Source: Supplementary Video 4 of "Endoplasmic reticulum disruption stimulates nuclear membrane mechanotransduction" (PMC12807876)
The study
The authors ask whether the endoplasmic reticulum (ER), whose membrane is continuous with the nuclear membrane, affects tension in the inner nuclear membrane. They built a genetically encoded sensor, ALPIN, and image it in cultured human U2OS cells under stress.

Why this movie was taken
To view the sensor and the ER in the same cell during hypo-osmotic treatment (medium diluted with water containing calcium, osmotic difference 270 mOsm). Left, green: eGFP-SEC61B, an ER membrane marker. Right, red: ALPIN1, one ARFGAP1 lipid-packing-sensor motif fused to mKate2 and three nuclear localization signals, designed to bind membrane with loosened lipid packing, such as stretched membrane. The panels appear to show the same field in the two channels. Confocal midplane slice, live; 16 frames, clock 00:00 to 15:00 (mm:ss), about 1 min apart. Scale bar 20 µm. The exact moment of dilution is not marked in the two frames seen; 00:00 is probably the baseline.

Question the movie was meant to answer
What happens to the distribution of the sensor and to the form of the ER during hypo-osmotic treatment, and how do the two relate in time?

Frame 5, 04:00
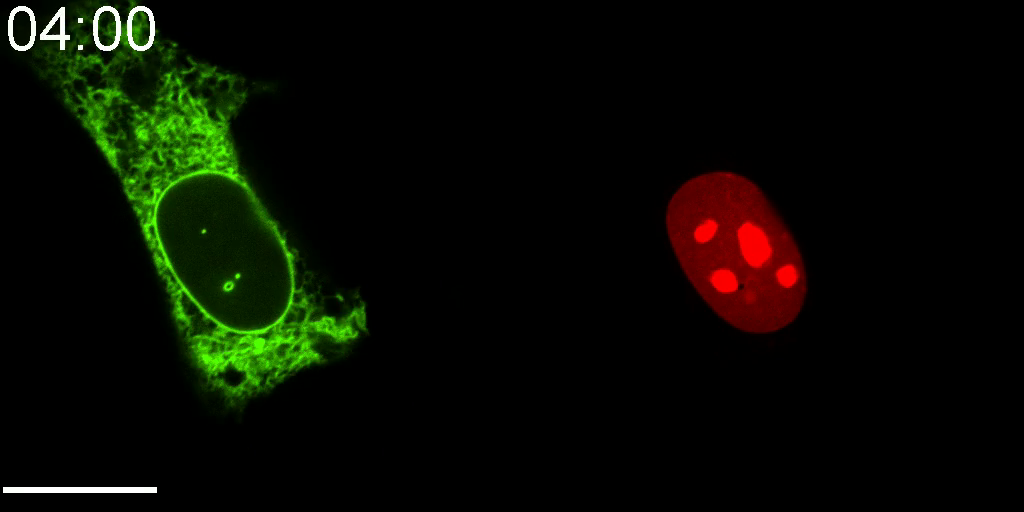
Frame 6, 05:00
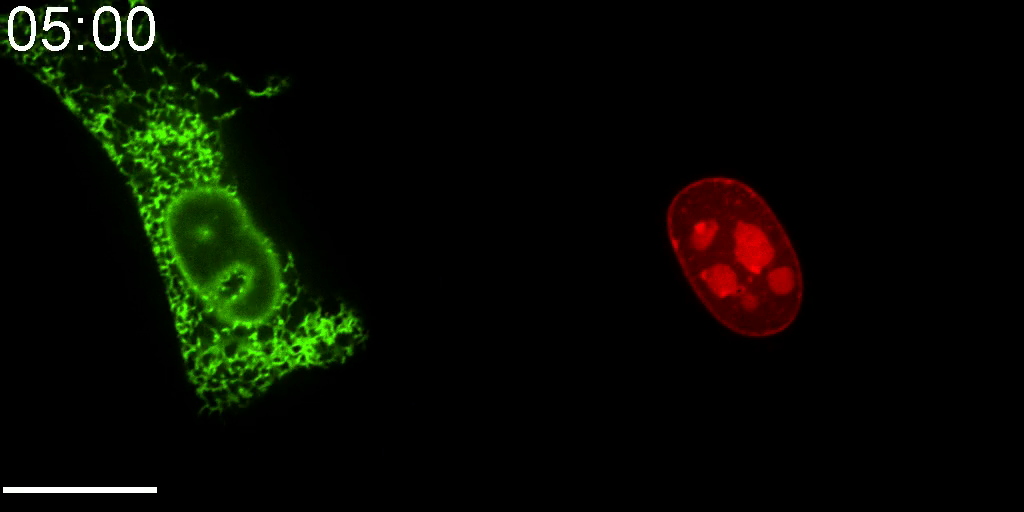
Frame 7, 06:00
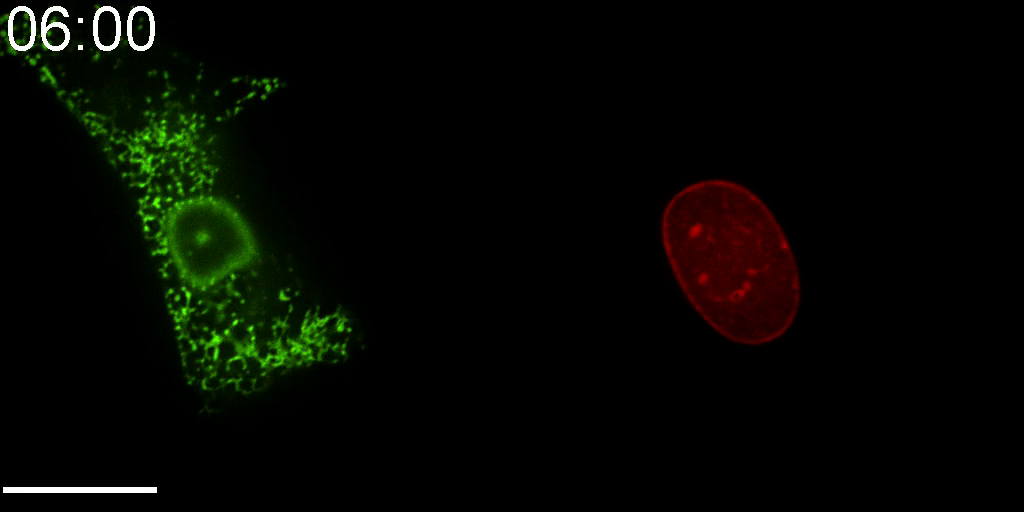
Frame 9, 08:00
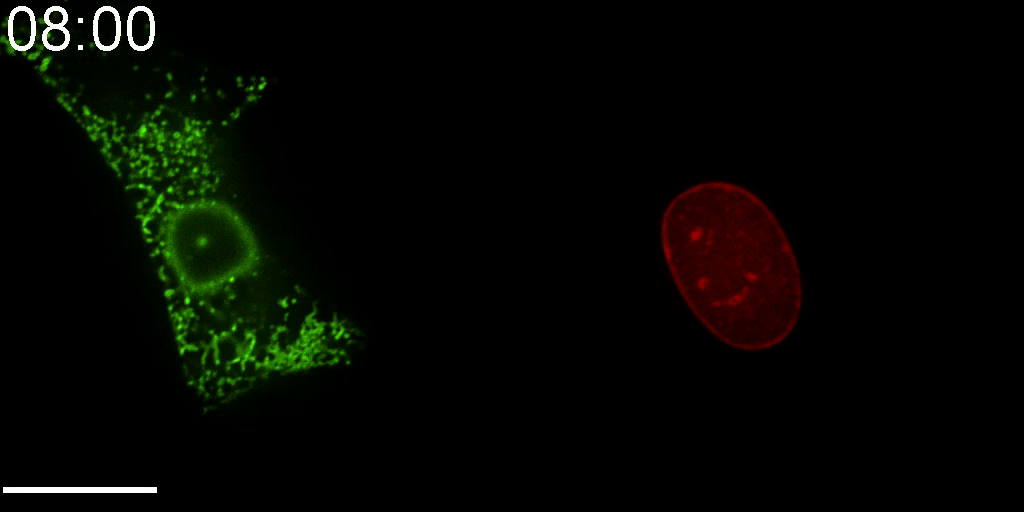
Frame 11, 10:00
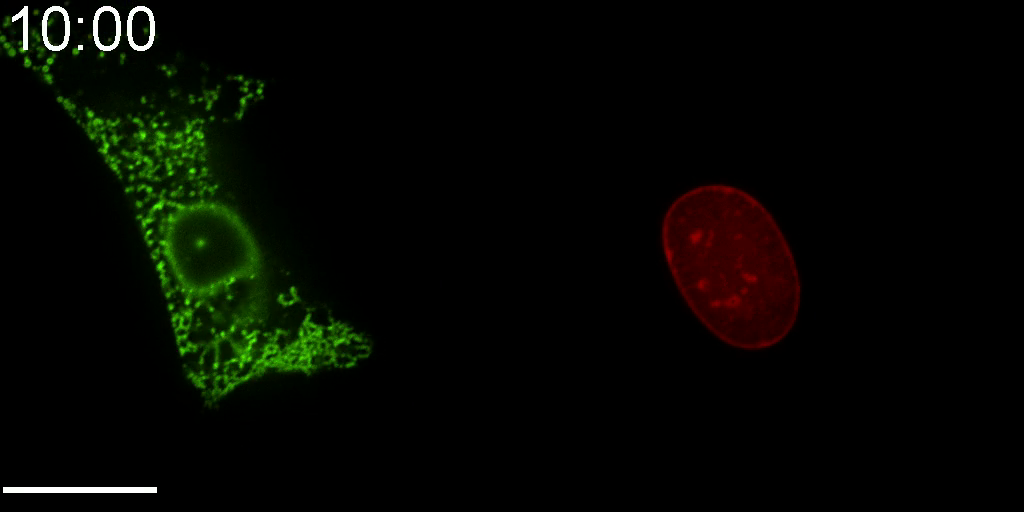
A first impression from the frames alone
Nucleoli blur, lose nearly all sensor enrichment within two minutes, then faintly refill as the nucleus shrinks. Seen in frames: the nucleoli are sharp and very bright at 04:00, enlarged, grainy and soft-edged at 05:00, and almost empty at 06:00. Pale round patches return at the same sites from about 12:00. The sites survive, so the nucleoli probably do not dissolve completely. Established: nuclear localization signals are basic and can bind RNA-rich material. Inference: dilution changes nucleolar material or weakens its hold on the sensor, releasing a large pool that could feed the rim. Part of the rim signal could then reflect sensor availability rather than membrane tension alone.

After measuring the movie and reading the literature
Nucleoli lose the sensor when cells swell
In the one cell filmed, diluting the medium made all four nucleoli (the nucleus's ribosome factories) lose a fluorescent membrane-tension sensor within two minutes and weakly regain it later; the paper already reports the loss as partial nucleolar dissolution.

The decisive experiments are missing from the movies and were not found in the paper: mKate2-NLS without the lipid-packing motif, and a structural nucleolar protein filmed live. What follows is therefore a measured loss with an inferred cause, from very few nuclei.

Nucleoli are dense RNA-protein droplets without a membrane. ALPIN1 collects in them before shock. The first reader saw that store vanish and asked whether its release feeds the rim signal used to read membrane tension.

The loss is real. In 4 of 4 nucleoli of the single ALPIN1 nucleus, brightness over nucleoplasm goes from at least 2.3-2.6 (clipped) through about 2.5 at 05:00, when the bodies are broader, to 1.02-1.13 at 06:00. By 15:00 it is about 1.3, at the original sites and above a rotated-map null. That refill does not repeat cleanly: in the one measurable ALPIN2 nucleus, only one of two nucleoli is above its null at the last frame.

The cause is best read as a changed nucleolus. ALPIN2 is lost on the same schedule in 2 of 2 nucleoli. cPla2, normally kept out, fills 5 of 5 holes in 2 nuclei, though one frame earlier than the ALPIN loss and in other cells. Nucleolar-ID spots fade too. Losing both enrichment and exclusion is hard to explain by one probe's weaker hold, but a combination is not excluded.

The reservoir idea fares poorly for the early rim. Rim excess at 05:00 is already 81-85% of maximum under nine analysis settings, with nucleoli still loaded; in the next minute nucleoli lose about 358k units and the rim gains 13-16k. ALPIN2 has a rim while its nucleoli are full, cPla2 makes rims with no store, and figures of permeabilized and ferroptotic cells show ALPIN1 at the rim, or rising there, beside bright nucleoli. A minor contribution, or later exchange, remains possible: one slice a minute, display intensities, clipped baseline. Dimming nucleoplasm can inflate rim ratios, as the authors state and address with lamin normalization.

The paper reports the core finding, "partial nucleolar dissolution as previously reported", citing this video with before and after images. Another group showed nucleolin and fibrillarin dispersing immediately in hypo-osmotic medium and reassembling on recovery. What is left, the one-nucleus order of events and weak refill, is minor. A next step would be motif-free mKate2-NLS with a nucleolar scaffold marker, filmed every few seconds in many cells.

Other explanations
1. Only sensor binding weakens, nucleoli intact: about 8%. For: basic localization signals can bind nucleolar RNA (established); no scaffold protein was filmed. Against: 5 of 5 cPla2 holes fill; Nucleolar-ID spots are lost.

2. Nucleolar release is a major source of the early rim signal: about 10%; a minor contribution is not excluded. The deciding test (motif-free control, or rim against store across many cells) cannot be run here. Against, in 1 ALPIN1 nucleus: rim excess at frame 6 is already 81-85% of its maximum across nine choices of threshold and band while nucleoli still have a ratio near 2.5; from frame 6 to 7 nucleoli lose about 358k and the rim gains 13-16k, while the absolute rim peak falls from 98 to 81. In 1 ALPIN2 nucleus the rim is visible with nucleoli full. cPla2 makes rims in 2 of 2 nuclei without a store. Rim with bright nucleoli is also shown in one permeabilized nucleus (Fig. 2g), and in the ferroptosis example (Fig. 3a) bright nucleoli persist while rim profiles rise. For or unresolved: frame 6 may itself follow some release, since the baseline is clipped and nucleoli have broadened; sampling is one slice per minute; the late fall in rim excess (94k at frame 10, 46k at frame 16) with refill is compatible with exchange or simply falling tension.

3. Membrane capture drains nucleoli: about 7% (overlaps with 1). Against: cPla2 holes fill; nucleoli persist beside a rim in Figs 2g and 3a.

4. Focus, bleaching or display artefact: about 2%. Against: opposite sign for cPla2, two ALPIN movies agree. Not excluded for small intensity changes, since raw data were not available.

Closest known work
Nearest: PMC12807876 (source, opened): same movie, same loss, named partial nucleolar dissolution. Left as new: only the minute-scale order (rim before emptying) and a weak refill, in one nucleus.
PMC9813255 (opened): HeLa nucleolin and fibrillarin disperse immediately at 220 mOsm and reassemble at PQBP5/NOL10-marked sites on return to isotonic medium. Same: dispersal, return at surviving sites. Differs: nucleolar proteins themselves, 20 min exposure, recovery in isotonic medium.
PMC6648358 (opened, passages): hypo-osmotic stress causes nucleolar R loops, damage signalling and silencing; sensor dispersal not addressed in what I read.
PMC13185464 (opened, passages): abstract describes a rapid, reversible nucleolar response shared with hypotonic stress.
PMC13530154 (opened, passages): nuclear-targeted ArfGAP1 motif binds the inner nuclear membrane in hypotonic U2OS cells, normalized to a no-helix control; a motif-free rim control in another construct and milder shock; no nucleolar dispersal found in passages.
PMC11661296 (preprint of source, opened): no match for "nucleol".

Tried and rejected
First crop and mask missed most of the nucleus; discarded. Late pale patches as mere texture: rejected for ALPIN1 by the rotated-map null, not rejected consistently for ALPIN2 by the patch null. Neighbouring ALPIN2 nucleus: step-like spot, not counted either way. One of the five cPla2 regions reads about 1.3 from frame 7 because it lies near the touching rims; it is used at frame 6 only. cPla2 radial profiles from a threshold mask in noisy background gave a plainly wrong outline (frame 5 area 36,987 px, both nuclei merged) and are not used. Rim strength against baseline nucleolar store across cells: not testable with one ALPIN1 nucleus.

